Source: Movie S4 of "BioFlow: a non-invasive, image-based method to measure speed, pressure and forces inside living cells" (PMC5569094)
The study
The authors develop software that follows the movement of fluorescent material inside a living cell and, using a fluid model of the cell interior, estimates velocity, pressure and forces. They test it on trophozoites of the parasite Entamoeba histolytica (strain HM1:IMSS), which migrate in an amoeboid way.

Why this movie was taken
It is raw input for the analysis, showing one untreated parasite moving freely on a conventional substrate. The grey signal is Bodipy-TMR cytochalasin D (50 nM, 15 min incubation), which binds the barbed ends of actin filaments and marks short filaments suspended in the cytoplasm; the outer cell membrane is not labelled. Single panel, 2D spinning-disk confocal, 63x oil objective, so material can enter or leave the imaging plane. Frames were taken without delay, with 50-100 ms exposure per plane; the exact interval for this movie is not stated. No clock or scale bar is visible in the frames inspected. The stated 2D pixel size is 0.16 µm, but it is unsure whether this file keeps that scale.

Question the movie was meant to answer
How do the cell outline and the labelled material inside it move over time as the parasite migrates?

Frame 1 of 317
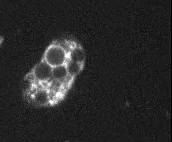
This is a trophozoite of *Entamoeba histolytica*, the motile feeding stage, which crawls by amoeboid movement. In work on these amoebae, contraction of an actomyosin cortex, mainly at the rear, pressurises a fluid, vacuole-rich cytoplasm (PMC11302856). Where the cortex weakens or detaches from the membrane, cytoplasm pushes out as a bleb-like pseudopod, and actin then reassembles there while the rear is drawn in. Fluorescent cytochalasin D binds filament barbed ends, so short filaments in the cytoplasm act as tracers of this internal flow. The experiment asks how the flow relates to changes in cell outline, and hence to pressure and force.

At this moment the cell is a compact, slightly elongated body about 22 µm long with no distinct pseudopod, and a single frame cannot reveal its direction of travel. Its cytoplasm is crowded: labelled filaments form bright, patchy material squeezed between several round, label-poor compartments, most likely vacuoles. One of the largest, about 5 µm across, stands apart: it has a continuous labelled rim, and its interior is clearly brighter than those of its neighbours. It could be a phagocytic or pinocytic vacuole with actin gathered around it, but a single body of this kind could equally be the nucleus, and there is no DNA marker to decide. I call it the rimmed vacuole only for convenience. These bodies should both obstruct the flow and be carried by it. Because the membrane is unlabelled, the visible edge marks labelled cytoplasm, and a clear, filament-poor protrusion could extend beyond it unseen.

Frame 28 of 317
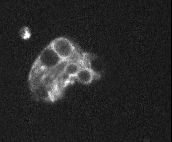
The trophozoite has broken its symmetry and started a pseudopod. For roughly the first half of the interval most of its outline barely changed while the vacuoles and filament patches shifted against each other. The end opposite the future pseudopod was the exception: its labelled margin was already drawing in. Then, within about ten frames, the flank of the vacuole-rich end bulged outward, leaving a concave margin beside it. A small vacuole now sits in the new lobe, apparently carried along by cytoplasm entering it. The opposite end has drawn in by about 2 µm, more than half of it before the bulge appeared. That order fits contraction at the future rear building pressure before the front yields, although this margin is dim and a slight change of focus could exaggerate its retreat.

The patchy filaments in the cell body have become streaks pointing roughly toward the lobe, as expected if cytoplasm is streaming there, although fast motion during the exposure could also smear them. A sudden bulge fits pressure-driven blebbing through a weakened cortex, but pressure is not visible here. Faint prongs flanking a dark gap at the tip may border a filament-poor bleb or another vacuole. The far side has become smooth, with a thin labelled rim, perhaps cortex under tension.

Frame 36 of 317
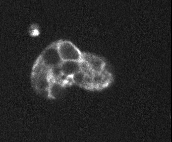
The trophozoite is filling its new pseudopod with cytoplasm and turning it into a broad front. The dark gap at the tip now reads better as a filament-poor bleb than a vacuole: a faint dome enclosed it, then labelled material spread in from the cell body within a few frames. The lobe kept advancing and is now finely granular, with bright filaments along one margin. These may mark actin reassembling or simply filaments swept there, since the tracer cannot separate the two. A faint zone beyond an internal labelled arc may be the next bleb.

The large vacuoles stay in the body while finer material enters, so the neck may act as a partial sieve. The rimmed vacuole there lost its round shape and flattened against its neighbour, as crowding toward the neck would cause. The small vacuole in the lobe lost its distinct ring, having deformed or left the focal plane. At the opposite end, a broad filament mass has thinned to a strand and the margin has drawn in by roughly another 1.5 µm in these few frames, so retraction continues while the lobe fills.

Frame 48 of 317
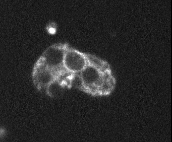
The trophozoite is now moving its bulky contents into the pseudopod, while the front itself advances only slightly and the lobe mostly broadens. The large vacuole that lay flattened under the rimmed one slid into the neck early, quickly becoming round, then moved more slowly into the lobe and now sits well inside it. This weakens my earlier suggestion of the neck as a sieve: it probably delayed this vacuole rather than excluding it.

The rimmed vacuole regained its round shape as its neighbour left, then shifted the same way. Such recovery suggests that crowding deformed it and that tension in its boundary or internal pressure restored it. Cytoplasm now fills the notch above the neck, joining body and lobe into a smoother outline.

The brightest filament clumps barely moved while the vacuole passed, so flow is uneven; they may be anchored or outside the main stream. The rear margin has crept forward only slightly, so internal transport still outpaces retraction.

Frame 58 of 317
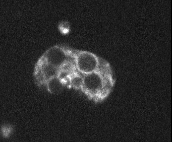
The trophozoite keeps loading its pseudopod with large vacuoles, while the growth of the lobe is redirected. The rimmed vacuole moved steadily from the body into the lobe's base. It became briefly oval early on, as if squeezed between the margin and the vacuole ahead, then regained its round shape, supporting a deformable body with a tense boundary. The vacuole ahead shifted toward the lobe's lower flank, and that flank bulged outward mainly in the second half of the interval, while the former tip stayed put. Cytoplasm probably now meets less resistance at this flank than at the tip, perhaps because the cortex is weaker there, but adhesion could also steer it.

Finely granular cytoplasm occupies the space the rimmed vacuole left, so the body does not collapse behind it. One bright filament clump at the neck stayed nearly still while its neighbour thinned or left focus, which favours local anchoring of the first. The rear margin advanced only slightly, so retraction still lags.

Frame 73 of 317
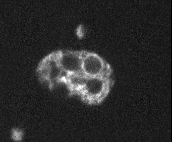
The trophozoite now draws its rear contents forward and starts to retract, while its pseudopod hardly advances. Early on, the large vacuole at the upper rear stayed almost still, then accelerated over the last several frames toward the rimmed vacuole, narrowing briefly before rounding up. The rear margin moved inward in the same late phase, and filament-rich cytoplasm took the vacuole's place. This timing fits rear cortical contraction driving contents forward, but the retraction is small and flow drawn from ahead could look similar.

The former tip has even receded slightly, while the lower flank crept outward and labelled material filled part of the notch beneath the neck. The cell is therefore mostly rounding up and redistributing volume, not translocating. The brightest neck clump again held its place as the vacuole passed nearby, strengthening the case for anchoring. At the lower rear, a dark compartment lost much of its bounding label; it may have left focus, opened outward, or become a filament-poor bleb.

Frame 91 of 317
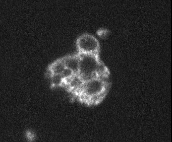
The trophozoite has abandoned its earlier front and opened a second pseudopod on the upper flank, almost at right angles to the first. The flank first swelled gently over the two large vacuoles, while their outlines blurred and the rimmed one's ring was lost. A faint, granular bulge then broke out, and within a few frames it held a round, label-poor body with a labelled rim, which enlarged as the protrusion lengthened. This is probably the rimmed vacuole carried in by the flow, since granular cytoplasm preceded it and the size is similar, but it left focus on the way, so a filament-poor bleb with a newly labelled cortex remains possible. Another large vacuole now sits at its base.

The former tip and lower flank did not advance, whereas the rear margin moved clearly inward and small vacuoles became distinct there. Rear contraction may therefore be driving fluid out through a newly weakened patch of cortex. The bright clump stayed put throughout, again suggesting anchoring.

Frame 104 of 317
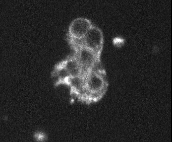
The trophozoite has made the second pseudopod its leading front and is streaming its contents into it. The round, rimmed body leads the advance at nearly constant size, with its own rim separating it from the granular cytoplasm behind. This favours a carried vacuole over a filament-poor bleb that would fill in. The large vacuole behind it became squared off as it passed through the neck, then slid alongside and rounded up, widening the protrusion. A smaller vacuole now follows in the neck.

In the later half, filament material in the body drew out into streaks converging on the neck, as expected of a central stream. The vacuole in the old lobe stayed largely outside it.

The rear and old front both pulled inward, mostly the rear, where a filament patch brightened, as contraction or compaction could produce. The bright clump still held its place while the notch beside it deepened. A small bright dot left just outside the margin may be a retraction remnant, perhaps marking adhesion.

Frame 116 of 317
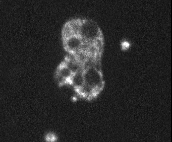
The trophozoite is filling and widening its second pseudopod instead of lengthening it: the tip barely advances while granular cytoplasm pours through a broadening neck and pushes out the flank nearer the rear. The small vacuole leaves the neck early, then settles against that flank. The large one behind the leader has moved up beside the tip.

The leading rimmed body loses its ring within the first half of the interval, and granular label gradually replaces its interior. A vacuole leaving the focal plane would look like this, but so would a bleb being filled, so my preference for a vacuole is weakened.

The old front now feeds the new one. Its margin draws inward, mostly late, and its vacuole, which had stayed outside the stream, comes to taper toward the neck, as if being pulled or squeezed in. That vacuole's larger outline may only be a wider cross-section in the focal plane. The dense filaments along the retreating edge fit a contracting cortex. The bright clump hardly moves, again favouring anchoring.

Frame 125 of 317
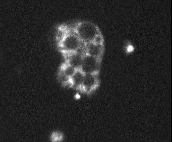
The trophozoite is emptying its old front into the second pseudopod, and vacuoles now queue through the wide neck. The tapering vacuole I described there was probably at least two overlapping bodies: a large one parted from a smaller one early on, then moved into the neck and rounded up, while the smaller stayed behind. Another vacuole became visible ahead of it around mid-interval and moved farther into the lobe, although it may partly have risen into focus.

The old front drew inward, so the notch beside the bright clump became shallower, as contraction pushing contents forward would produce. The tip did not advance. Instead, its shoulder on the side nearer the rear bulged outward, perhaps the next site of weak cortex. Fine granular cytoplasm in the lobe became coarse, bright strands between vacuoles, consistent with crowding or actin reassembly.

The small external dot followed the retreating margin, so it may be tethered to the cell, which weakens my fixed adhesion-remnant reading.

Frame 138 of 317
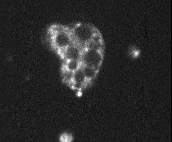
The trophozoite extends the shoulder on the side nearer the rear into a forward lobe while the old body narrows into a tail. The shoulder advanced by about 2.5 µm, mainly over the first two thirds of the interval, led by granular cytoplasm with one vacuole following, and then slowed almost to a stop; the former tip did not advance. This supports my guess that the shoulder was the next yielding site, although a local change in adhesion could also redirect growth.

Behind it, the old front pulled in steadily and its notch vanished into a smooth flank with a thin labelled rim, consistent with a tense cortex. The large neck vacuole moved forward into the broad front and smaller ones closed in behind, as contraction pushing contents forward would produce. The vacuole ahead lost contrast, probably leaving focus.

The tapered end resembles a uroid, the contractile tail of migrating amoebae. The external dot now touches its tip through a short labelled bridge, strengthening the tether reading.

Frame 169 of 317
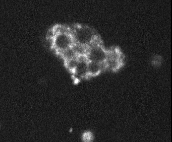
The trophozoite has opened a third protrusion, a bleb-like lobe on the smooth flank where the first pseudopod had been withdrawn, while the shoulder stayed almost still. For about two thirds of the interval the outline barely changed, while the labelled rim along the flank seemed to broaden. A faint granular bulge then appeared outside that rim, which persisted as an arc at its base. This is strong evidence that the membrane separated from the cortex and cytoplasm passed through or around it.

Within a few frames the lobe widened, its edge became brightly labelled and the arc largely disappeared, as expected if old cortex broke down and a new one formed, although swept-in filaments could also brighten the edge. The large vacuole and a smaller one beside it were squeezed together against the flank until they looked like one elongated body; as the lobe grew they separated again, and the large one rounded up at the lobe's mouth.

The tail crept inward, then shortened faster as the lobe grew, and its dot merged with the tip. Rear contraction probably helped drive the outflow, though pressure release at the bleb could also have let the rear shorten.

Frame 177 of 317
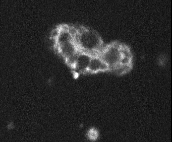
The trophozoite is converting the bleb into a true leading lobe by loading it with cytoplasm and its large vacuole. This vacuole paused at the mouth at first, then slid inside over the second half of the interval and stayed nearly round, so the neck had already widened enough to pass it. The lobe meanwhile advanced and broadened. Finely granular cytoplasm merged into a continuous stream from the old front through the neck, and smaller vacuoles closed in behind.

The lobe's bright edge patches spread into a thinner rim, consistent with a new cortex being stretched or with filaments dispersing. Along the lower flank, the labelled rim lengthened into a strand running into the lobe, with fainter cytoplasm outside it. This is probably residual cortex that the membrane has left behind, supporting detachment.

The tail retracted mainly early, before the vacuole entered, and the old front's outer flank drew in slightly. Rear contraction may have started the flow, but it does not track the vacuole's passage closely. A dark zone lengthening beside the old front's vacuole is probably a second vacuole coming into focus.

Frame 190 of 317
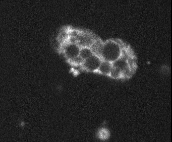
The trophozoite is committing more of its contents to the third lobe, passing a second large vacuole through the neck while smaller ones advance beside it along the lower flank. The large vacuole first drifted toward the neck, tapered against it, then crossed faster after mid-interval, squaring off before rounding up inside the lobe. This again suggests a deformable body under tension, squeezed by a neck that still resists it. The earlier vacuole in the lobe faded into granular signal early on, probably by leaving focus.

The lobe's tip advanced mainly early, then nearly stopped while its lower side kept widening. As the smaller vacuoles moved forward, the labelled strand there shortened into bright patches and the lower notch smoothed out. This fits residual cortex being broken down or compacted, though focus could contribute.

The rear margin kept drawing inward, consistent with contraction feeding the flow. The tail's bright dot spread into a small cluster and moved little, so it may be lightly attached to the substrate.

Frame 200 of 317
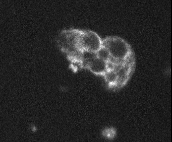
The trophozoite is redirecting its third lobe: the tip has stopped, or even receded slightly, while the lower flank pushes out. A faint bulge first formed outside a bright patch on that flank, then enlarged and filled with granular cytoplasm and small label-poor bodies, carrying the patch outward. This order suggests a small bleb that was filled from inside. The patch is probably residual cortex, and its movement outward indicates that it was not firmly anchored.

Behind it, the vacuoles advanced toward the neck. The small one moved between its larger neighbours, and the rearmost followed, flattening before its outline blurred. A large rounded body also sharpened against the upper flank, probably entering focus, with a thin bright rim where the cortex may be stretched over it.

Filament-rich material at the rear shifted forward and the margin there dimmed, consistent with retraction, though tilting out of focus could contribute. The tail cluster crept inward by about 1 µm while the contents streamed past it, so it lags behind the flow but is not fixed to the substrate; this weakens the attachment reading.

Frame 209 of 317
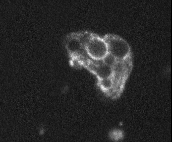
The trophozoite is turning the small bleb on its lower flank into the new leading tip, steering the third lobe sideways. A faint zone first spread beyond the bright arc bordering a small vacuole. Granular cytoplasm then filled it and the tip lengthened, mostly after the first third of the interval. The arc ended up along the tip's side as filaments in the lobe drew into streaks pointing down it, consistent with flow past residual cortex. The lobe's former front drew in slightly, so growth here is partly redistribution of volume.

The rear margin also moved inward, and the tail cluster was drawn against the body. The flank between tail and lobe straightened under a thin labelled rim, as cortical tension would produce.

The upper rounded body moved toward the neck with a nearly complete labelled ring, including its cytoplasmic side. My stretched-cortex reading was therefore too narrow: much of this label surrounds the body itself. It is about 5 µm across and brighter inside than the neighbouring vacuole, like the rimmed vacuole of the first frames, so it is probably the same body back in focus. A persistent single body of this kind could be an actin-coated vacuole or the nucleus; this label cannot separate them.

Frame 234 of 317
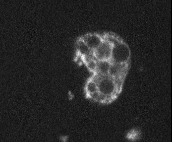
The trophozoite is rounding its narrow tip into a broad, vacuole-filled lobe, then pausing. The tip advanced over roughly the first half of the interval as two vacuoles moved in from the neck. The smaller was displaced toward the tail-side flank, which bulged outward and left a sharp waist behind it. The rear margin drew in mostly during the same phase, consistent with contraction feeding the outflow, though the timing alone cannot show which drives which.

Once advance nearly stopped, the filament streaks in the lobe gave way to granular cytoplasm, supporting their origin in flow. Bright patches now line the front, perhaps a reassembled cortex resisting further expansion. Another vacuole waits behind the waist.

The ringed vacuole lost its sharp rim early as granular label covered its interior. It probably moved out of focus, and a labelled coat seen face-on would look like this, but a nucleus is still not excluded. The tail cluster crept inward only slightly, its strands enclosing a small gap, as folded, compacted cortex might.

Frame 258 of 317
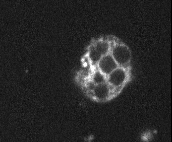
The trophozoite has ended its pause by opening a small bleb-like bulge into the waist, on the flank between tail and lobe, while the lobe's tip draws back slightly. The outline changed little at first. Then, around mid-interval, faint granular cytoplasm appeared outside the labelled rim, which stayed behind as an internal arc and later broke up and condensed into bright material at the bulge's base. This again favours membrane detaching from cortex, with residual cortex being compacted or dismantled. In the last few frames, as this bulge stopped growing, the opposite flank also began to swell, by nearly 2 µm, with blurred granular label beyond its rim. The cell may therefore be yielding at a second site.

The rear margin moved inward mainly in the same late phase, carrying the brightening tail cluster with it, so rear contraction may have helped drive the outflow. The waist disappeared, and the cell became compact rather than translocating much.

The rear vacuoles crowded forward, and the central one became angular between its neighbours, as deformable bodies do when packed together. Its interior also cleared of granular label while another vacuole sharpened beside it, probably because both came into focus.

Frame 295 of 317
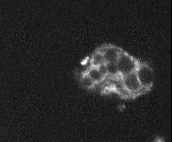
The trophozoite has switched fronts again, opening a fourth lobe on the flank opposite the tail cluster and abandoning its last bulge. A large vacuole pressed against that flank, turned oval and was carried outward with granular cytoplasm. The central vacuole followed into the place it left, then rounded up behind it. The leader faded in mid-interval and sharpened later, probably dipping out of focus. Growth was quickest in the first half and had nearly stopped by the end, suggesting that the new cortex now resists, or that driving pressure has fallen.

The third lobe shrank as its vacuole shifted toward the new neck, and the rear margin drew in steadily, as expected if contraction there supplied the outflow. Filaments brightened beside the notch between old and new lobes, consistent with compaction or local contraction.

The tail cluster stayed put while neighbouring filament-rich cytoplasm thinned and moved away, strengthening the case for substrate attachment. A bright arc behind the leading vacuole could be residual cortex or filaments squeezed between vacuoles.

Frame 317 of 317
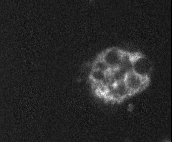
The trophozoite stops extending its fourth lobe and rounds up, so the movie ends with the cell compacting around a stalled front. The rear margin draws inward by about 3 µm while the front stays put or slips back slightly and the leading vacuole remains there. The notch between old and new lobes fills with granular cytoplasm and a small vacuole, becoming convex. Displaced rear contents therefore seem to widen the body rather than advance the tip, as expected if the front resists further expansion. Two loose bodies outside the cell keep gliding past, but the front does not move with them, so the retraction belongs to the cell rather than to a shift of the field.

Almost no label covers the leading vacuole's outer side, whereas filaments gather into a bright wedge beside it. The vacuole may exclude cytoplasm there, with thin or filament-poor cortex outside.

The tail cluster fades early without following the margin, leaving only faint traces. It may have disassembled, been left behind or lost focus; the last would leave the attachment reading undecided. A compact bright spot appears centrally and persists, probably condensed filaments, though focus could reveal it.

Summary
This *Entamoeba histolytica* trophozoite moves by repeatedly opening a lobe at one part of its margin, filling it with cytoplasm and vacuoles, and drawing in the opposite side. Times are frame numbers because the interval is unknown; lengths use the scale bar of the authors' companion movie of the same cell. The cell began compact, opened its first pseudopod by frame 28 and loaded it with large vacuoles through frame 73. By frame 91 it had switched to a second lobe almost at right angles, which advanced to about frame 104, then widened and grew a shoulder while the old front emptied and a narrow tail formed (frame 138). A third, bleb-like lobe opened from the smooth flank by frame 169 and was redirected sideways by frames 200-209. After a pause and a small bulge at the waist (frame 258), a fourth lobe grew by frame 295 and had stalled by frame 317 as the cell rounded up. Actomyosin contraction at the rear, reported to drive these amoebae by pressure on uncoated glass (PMC11302856), probably drives the flow, but neither myosin nor pressure was visible here.

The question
The movie answers this largely. The labelled outline changes in bursts: local lobes grow quickly, then stall or turn, while the rear usually retracts more gradually and can start before the lobe opens (frames 28, 91). Inside, granular cytoplasm usually enters a lobe first and vacuoles follow, deforming at the neck (frames 48, 104, 190). Streaks converge on active necks, while the clump beside the first neck shifts by only about 1 µm from frame 48 to 116, so flow is uneven. The cell's centre ends about 16 µm from its start, less than its 22 µm starting length. Loose bodies outside glide past at different speeds while structures in the cell stay put, so field drift does not explain this. True membrane position, out-of-plane flow and absolute speed remain unresolved. In the authors' companion analysis (Movie S5), growing lobes and the opposite side lie toward opposite ends of the estimated pressure map, as a gradient filling the lobe would; this is a model estimate, not a measurement.

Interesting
First, labelled arcs stayed behind as faint cytoplasm appeared outside them (frames 169, 258), then broke up. The membrane probably detached from its cortex, which was later dismantled. I am fairly confident of detachment, less so of dismantling. Imaging a membrane dye with an actin reporter would test both, and would check whether cytochalasin D itself promotes blebbing.

Second, one round compartment at a time carried a strong labelled ring and a brighter interior than its neighbours (frames 1, 73, 209). At about 5 µm across each time, it is probably a single body that left focus and returned. It could be an actin-coated vacuole or the nucleus, and I cannot choose between them. Z-stacks with DNA and endocytic markers would discriminate.

Third, new fronts opened on flanks rather than extending the old tip (frames 91, 169, 295). Reassembled cortex may stiffen each front until another patch yields. The switching is clear, but its cause is a guess; adhesion or vacuole crowding could contribute. Imaging myosin and adhesions, with local cortical ablation or myosin inhibition, would test this.

